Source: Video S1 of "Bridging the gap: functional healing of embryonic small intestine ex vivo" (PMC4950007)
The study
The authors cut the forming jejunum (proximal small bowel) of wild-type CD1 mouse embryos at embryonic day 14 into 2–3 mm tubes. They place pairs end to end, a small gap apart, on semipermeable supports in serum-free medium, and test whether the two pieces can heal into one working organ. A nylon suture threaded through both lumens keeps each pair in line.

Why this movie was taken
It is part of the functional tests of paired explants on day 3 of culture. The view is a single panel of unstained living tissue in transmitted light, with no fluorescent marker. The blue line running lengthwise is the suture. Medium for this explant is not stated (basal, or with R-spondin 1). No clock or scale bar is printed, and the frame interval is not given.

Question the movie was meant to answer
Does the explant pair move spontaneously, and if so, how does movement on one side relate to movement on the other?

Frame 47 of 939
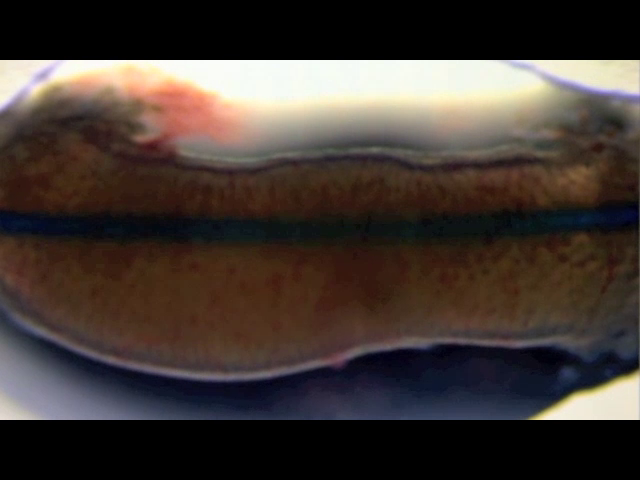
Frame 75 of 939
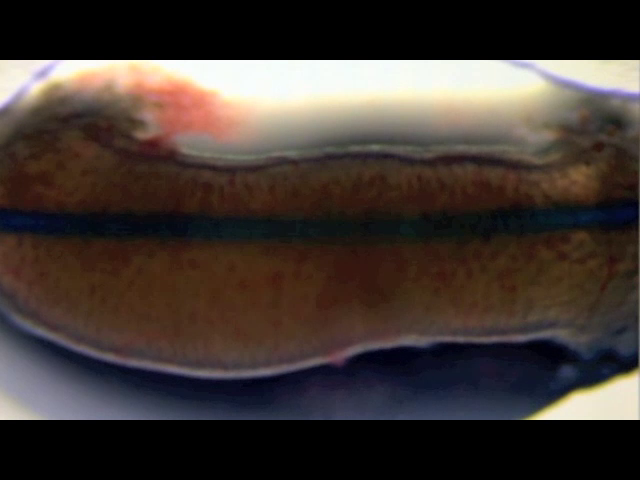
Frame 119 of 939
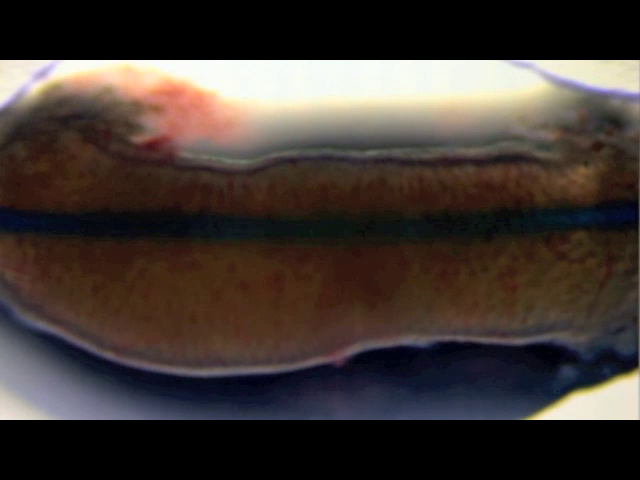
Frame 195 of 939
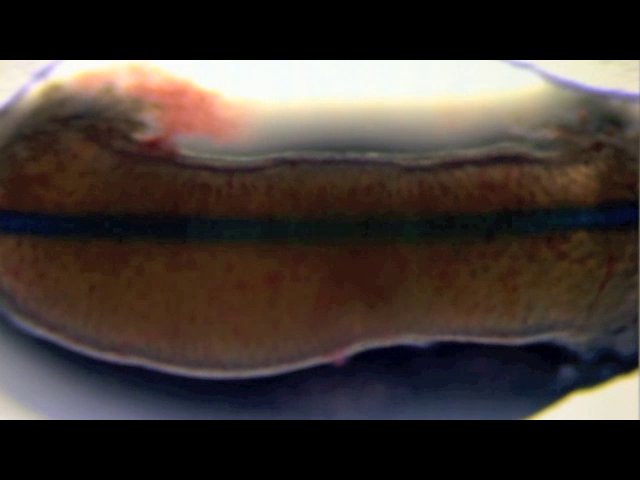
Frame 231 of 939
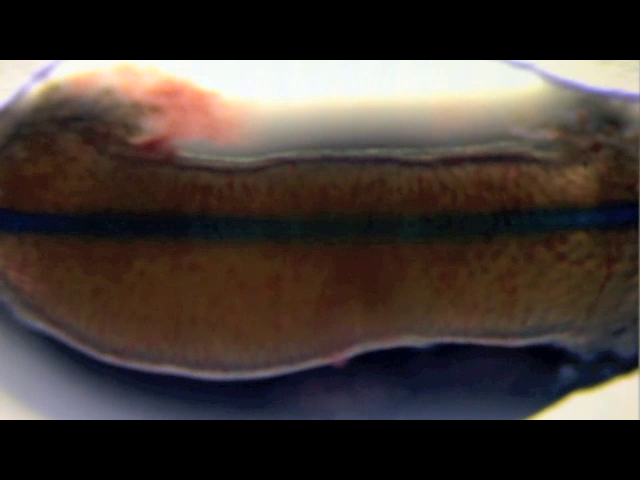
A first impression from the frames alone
The recurrent notch may sit on a fixed structural boundary, making it a third and possibly oblique candidate for the seam. Seen: in the close-ups the line under the upper wall changes from a thin outline to a thicker, darker one near the notch. The change stays at almost the same place when the trough is elsewhere (75, 242, 491, 667, 717). A darker band of tissue lies between the suture and the step throughout, and a small reddish spot stays fixed on the lower wall at the step. Together these roughly trace an oblique line across the tube. Activity also treats the notch as special: outward waves start there (43-87, 351-385, late in the movie), the broader-side trough of 503-553 merges into it, and opposing troughs end there near 657-667. Inference: a cut edge with a gap in muscle alignment, trapped blood cells or a partial join would be opaque, fold easily, block some waves and start others. If so, several troughs described as passing mid-length reached the seam without crossing it, and 761-797, moving inward from the notch, becomes the main candidate crossing. The notes considered only the step and the ragged outer end as seams.

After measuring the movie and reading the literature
The recurrent gut notch is probably no seam
A spot where the gut wall repeatedly puckers was suspected to be the hidden join between two gut pieces, but it is no stronger a barrier to waves than other places along the wall, it does not look like the proven join in the companion movie, and this movie may show a single older gut segment with no join at all.

The first reader asked whether a place where the upper gut wall repeatedly puckers marks a hidden join. The decisive test, histology or a labelled partner at the notch, cannot be run here.

The fixed marks are there. The dark line under the wall strengthens from about 10 grey levels at x=350 to about 30 at x=455-470, in the same place in 9 of 9 frames plotted. The change is gradual over some 70 pixels. A darker patch stays at x=368 +/- 1 and a reddish spot at x=334 +/- 2, but the patch fades before the lower wall and is faint above the suture, so it is not a band across the tube. The marks line up roughly, having been picked after the fact.

Movement is mixed. Of 9 contractions reaching the notch, 5 start or stop near it; 4 span it. Only 2 travel steadily over it, both leftward, and no rightward crossing was seen. That supports the reader's sense of a favoured site. But other wall sites are spanned by 2 of 7 to 6 of 9 contractions, so the notch is not an exceptional barrier. Coupling is equally low at x=490, and wall excursion is not reduced. Crossing alone cannot exclude a healed seam, since the paper claims such seams pass waves.

In the one companion movie, the known join is a frilly pale collar with little traced motion between active walls. The notch lacks both.

The source paper changes the question. The Fig. 2A-D stills, said to come from the healed-pair video, plainly match s002, not this file. The only other listed video shows embryonic day 17 jejunum. The same lab keeps such segments straight with a luminal suture, so a blue thread does not prove a pair. I infer, at about 75%, that the files are swapped and this movie has no join. Against this, the thread looks too thick relative to the tube for the stated 10/0 suture. If it is a pair, the ragged right margin is a better seam candidate.

Favoured starting sites, two-way spread and cancellation of meeting waves are reported in chick embryonic gut without any seam (PMC5319669; favoured sites in PMC11903454), and random two-way origins in mouse (PMC11458798). What causes the dark patch, the spot and the preference for this site is untested. What remains is ordinary: real static marks, a favoured site in one specimen, and an unsupported seam reading. The useful by-product is the probable file mix-up, which the original captions or the authors could settle.

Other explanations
1) Healed pair with its seam at the ragged right margin (x about 590-600): about 12%. For: frilly edge, dark band, tissue beyond, like the s002 collar. Against: at the field edge; Fig. 2 uses the other file. 2) Oblique seam through notch, dark zone and spot: about 8%. For: rough collinearity; 5 of 9 contractions start or stop near the notch; no rightward crossing. Against: 2 of 9 steady leftward crossings; other sites are no better at passing contractions; no collar; dark zone incomplete. On the lower wall at the spot, 1 of 7 contractions spans at threshold 1.5 px but 7 of 9 at 1.0 px, and motion there is only about 2 px and nearly synchronous, so this test is uninformative. The oblique misaligned join in Fig. 1G is an obvious double wall. 3) Local anatomy (mesentery attachment, vessel, lumen content, out-of-focus tissue) gives the dark zone and spot: compatible with the best explanation; not tested. Dark blue out-of-focus material begins below the wall at the spot. 4) Compression or drift: rejected for position (marks fixed to 1-3 px), not for the exact outline of the dark zone.

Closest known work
Nearest: PMC5319669 (passages opened): chick embryonic gut, where waves arise at nucleation sites, spread both ways and annihilate on meeting, with no join. Same kind of behaviour; differs in species, and it has no wall marks. PMC11458798 (passages opened): mouse E14.5 gut, waves from random points spreading both ways. PMC11903454 (passages opened): chick caecum, wave origins confined to favoured sites. PMC4950007 (opened): the true seam, not this notch. PMC6485323 (passages opened): same lab, E17 segments on a luminal suture; its figure was not viewable. PMC8874353 and PMC9465477 seen only in search lists. Left as new: nothing biological; only the probable swap of the two video files.

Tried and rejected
First edge trace jumped near x=175-265 and carried drift; replaced by local profile matching with drift subtraction (a check failed, 14 worked). A check returned nothing; repeated as 18. Villus stripe spacing (weak) and suture width do not settle the specimen. The s002 trace is distorted by collar and camera drift, so its coupling values are not used. Contraction intervals (124-137 frames at three main-movie sites, 90 at x=430, 151 at x=310, against about 245 in s002) are not used as evidence of age: the time bases are unknown. The lower-wall crossing test depends on threshold. My first draft leaned on crossings too strongly; the count narrowed it.

